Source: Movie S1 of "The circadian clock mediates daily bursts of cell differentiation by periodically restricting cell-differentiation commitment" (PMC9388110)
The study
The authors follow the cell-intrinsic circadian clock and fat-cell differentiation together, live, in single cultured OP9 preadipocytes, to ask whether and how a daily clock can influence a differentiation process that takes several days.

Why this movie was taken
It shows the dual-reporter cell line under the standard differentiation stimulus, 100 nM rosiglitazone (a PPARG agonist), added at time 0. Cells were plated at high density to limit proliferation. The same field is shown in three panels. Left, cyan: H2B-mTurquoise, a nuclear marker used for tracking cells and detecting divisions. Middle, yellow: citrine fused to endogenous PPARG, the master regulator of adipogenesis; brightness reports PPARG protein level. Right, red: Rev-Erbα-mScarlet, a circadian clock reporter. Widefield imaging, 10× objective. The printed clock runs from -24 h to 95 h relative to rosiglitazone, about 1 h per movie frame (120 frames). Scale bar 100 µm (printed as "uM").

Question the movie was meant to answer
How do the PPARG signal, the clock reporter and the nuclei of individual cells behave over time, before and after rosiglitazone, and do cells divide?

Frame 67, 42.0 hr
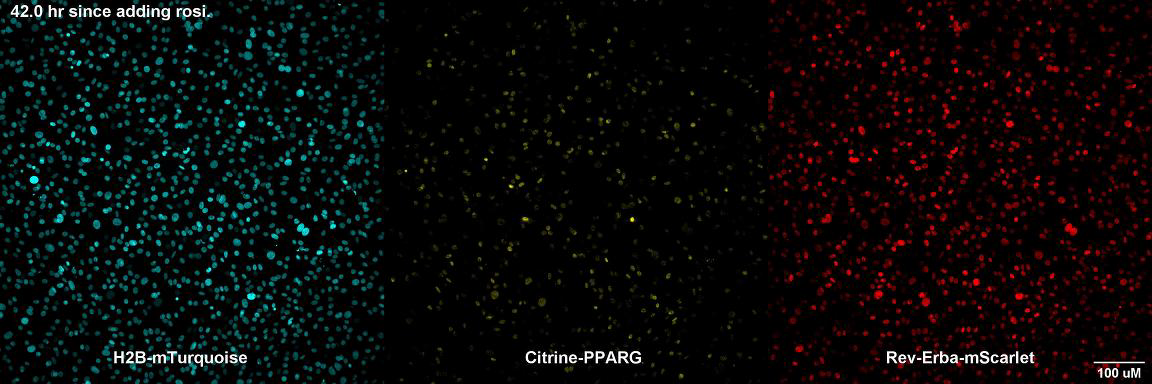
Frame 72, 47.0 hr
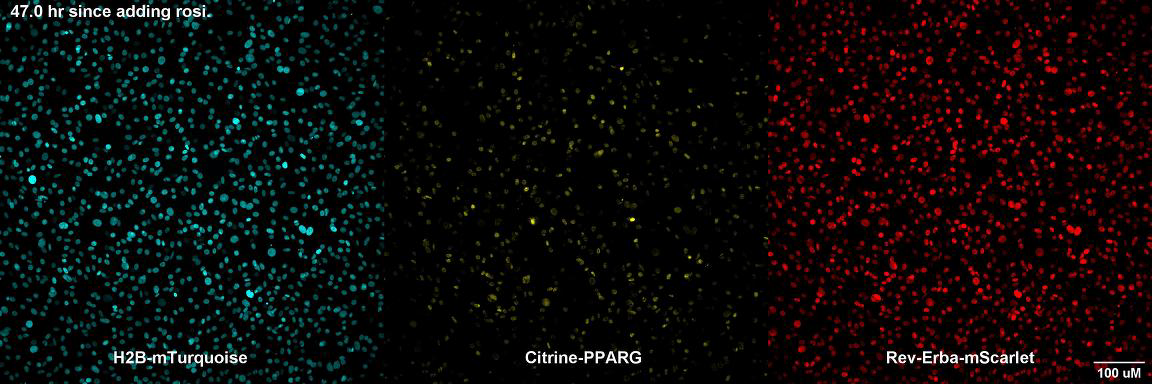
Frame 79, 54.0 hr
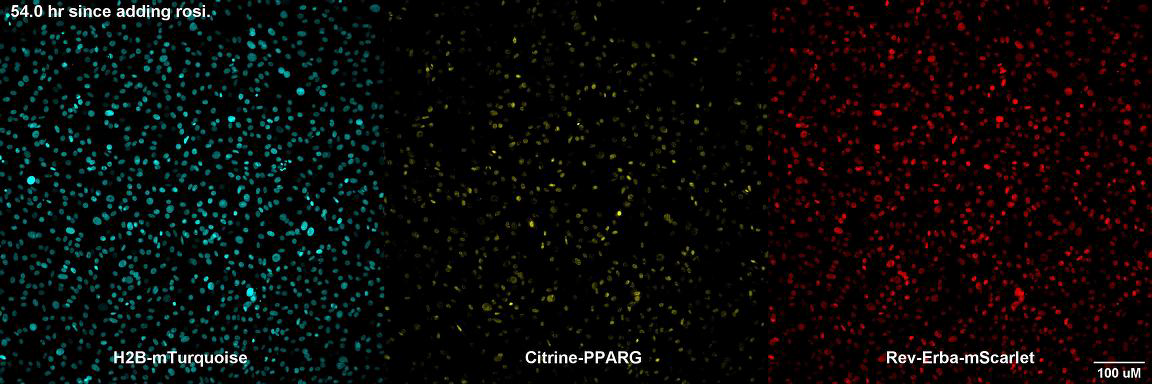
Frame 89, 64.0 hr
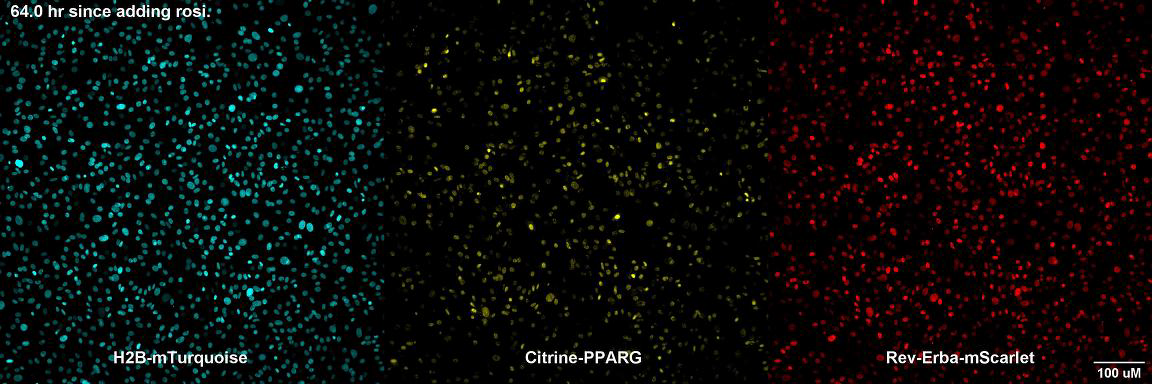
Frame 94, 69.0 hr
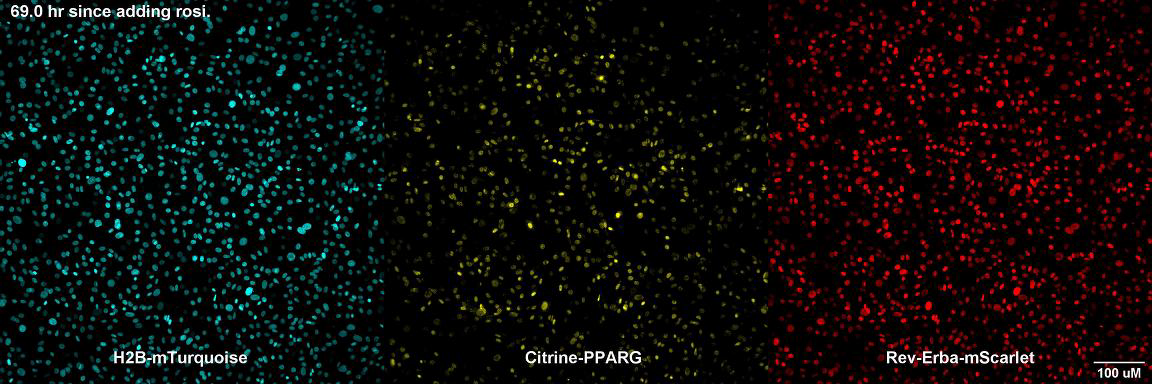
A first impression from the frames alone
PPARG accumulates in single cells mainly while that cell's own clock reporter is rising. Seen in frames, as tracked in the notes: relative to H2B, PPARG gains about 3–7% per hour in nuclei whose Rev-Erbα is rising and about 0–1% per hour in those falling. This holds at 41–47, 57–63 and 75–81 h. The population average pauses at about 49–57 h and resumes with the next clock upswing. The split persists at 75–81 h, when cells have drifted apart in phase, so a shared time of day or time since drug cannot easily explain it. Inference: the clock sets the rate of PPARG build-up, so a multi-day process advances in daily bursts. Cause is not shown.

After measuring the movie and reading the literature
Fat-cell master protein rises with daily clock
As preadipocytes turn into fat cells, the master regulator PPARG builds up faster while the clock reporter is rising than while it is falling; the paper already reports and plots this, and in this single field the cell-by-cell version is real in direction but weak (37 of 58 and 32 of 46 cells on days two and three, 24 of 49 on day four).

The limits come first. This movie cannot test cause, because no clock-dead or unrelated-protein movie exists, and its cell-level evidence is mixed. Matched for hour, only 103 of 187 tracked cells gained more PPARG during their own rising hours than their own falling hours, which is not significant.

Preadipocytes given rosiglitazone build up PPARG over days while their clock runs. The first reader proposed that each cell adds PPARG mainly while its own Rev-Erba reporter rises. I tracked nuclei by H2B in both movies.

At the population level the pattern is clear. PPARG gains about 7% per hour at 36-42 h, slows to about 2% at 51-54 h as the reporter falls, and returns to about 4% at 60-63 h. In single cells, the plain rising-against-falling comparison roughly reproduces the reader's numbers. But H2B, which should ignore the clock, correlates with the reporter too, so shared noise contributes.

I then took PPARG and reporter slopes from alternating frames and compared cells at the same hour. The H2B control fell to chance. Rising hours still won in 37 of 58 cells at 33-57 h and 32 of 46 at 57-75 h, but in 24 of 49 at 75-91 h. Exchanging reporter traces between cells gave p 0.06, 0.11 and 0.010 for these windows, and a disjoint-frame version gave 0.27 at 75-86 h. The late tests disagree, so the 75-81 h split, the reader's argument against a shared time of day, is not secure here. In Movie S2, CEBPA shows the same sign in 308 of 542 cells, although its population slope has no clear daily rhythm. Bleed-through is unlikely but only partly tested.

That the clock sets the rate of PPARG build-up is the paper's own conclusion. The text says PPARG synthesis rises more strongly in the reporter's rising phase. Fig. 4A plots the oscillating PPARG slope and its loss after Bmal1 knockdown, Fig. 4J aligns it to single-cell phase, Fig. 4M shows FABP4 without rhythm, Fig. S5 shows that CEBPA knockdown flattens it, and Fig. 3 and S3 shift the timing with drugs. Most of the checks the reader asked for were done by the authors in thousands of cells. The nearest other paper I opened, PMC9721491, uses the same PPARG slopes without a clock analysis in the passages read.

A possible weakening on day four is not supported consistently. The finding is real in direction, overstated per cell, and already published in the source paper.

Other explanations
1. Shared focus, brightness or tracking noise. Inflates the same-frame split (H2B slope correlates too); with interleaved frames the H2B control is at chance while PPARG keeps an excess. Sole cause about 5%; partial contributor likely.
2. Shared time since drug, not the cell's own clock. Cells are largely in phase at 42 h, and hour matching shrinks the effect (112 to 103 of 187 cells). This movie alone does not firmly exclude it. Bmal1 knockdown, DMI phase shift and LH846 period lengthening argue against it. About 3%.
3. Red-to-yellow bleed-through. Before drug the reporter swings 4.5-22.8 while yellow stays 0.34-0.56, slope -0.002, but black clipping limits this test and Movie S2 has a pre-drug slope of 0.013, correlation 0.45. Yellow keeps rising as red falls, and FABP4-citrine shows no rhythm. About 3%.
4. PPARG drives the reporter. The reporter oscillates before PPARG rises. About 1%.

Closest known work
PMC9388110 (source, opened, start and keyword passages): same finding in the same cells with far larger n and knockdown controls; differs only in absolute slope rather than percent of PPARG/H2B, and in pooling cycles in Fig. 4J. Nothing established here is left as new.
PMC9721491 (opened, passages): same group, citrine-PPARG OP9 cells, 8 h PPARG slopes, CEBPA then FABP4 feedback before commitment; same readout, but in the passages read the word circadian appears only in reference titles, and the stimulus is mostly DMI.
PMC10537147 and PMC3433147 (openings of abstracts only, not opened): clock modulation in 3T3-L1 adipogenesis; PPARG rhythm in pancreatic cancer lines.

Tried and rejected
Same-frame slopes as sole evidence (H2B correlates too). Phase-resolved slopes and several interleaved rho values for Movie S2 returned NaN because the reporter is clipped to zero at trough; rerun with clipped hours left out. Bleed-through fit by PPARG level was not decisive: 0.06-0.10 in dim to mid nuclei, 0.02 in bright. Few long tracks (86 of >=80 frames), so cells were compared mostly within one cycle; for 66-75 h only 9 cells have both directions (5 of 9).

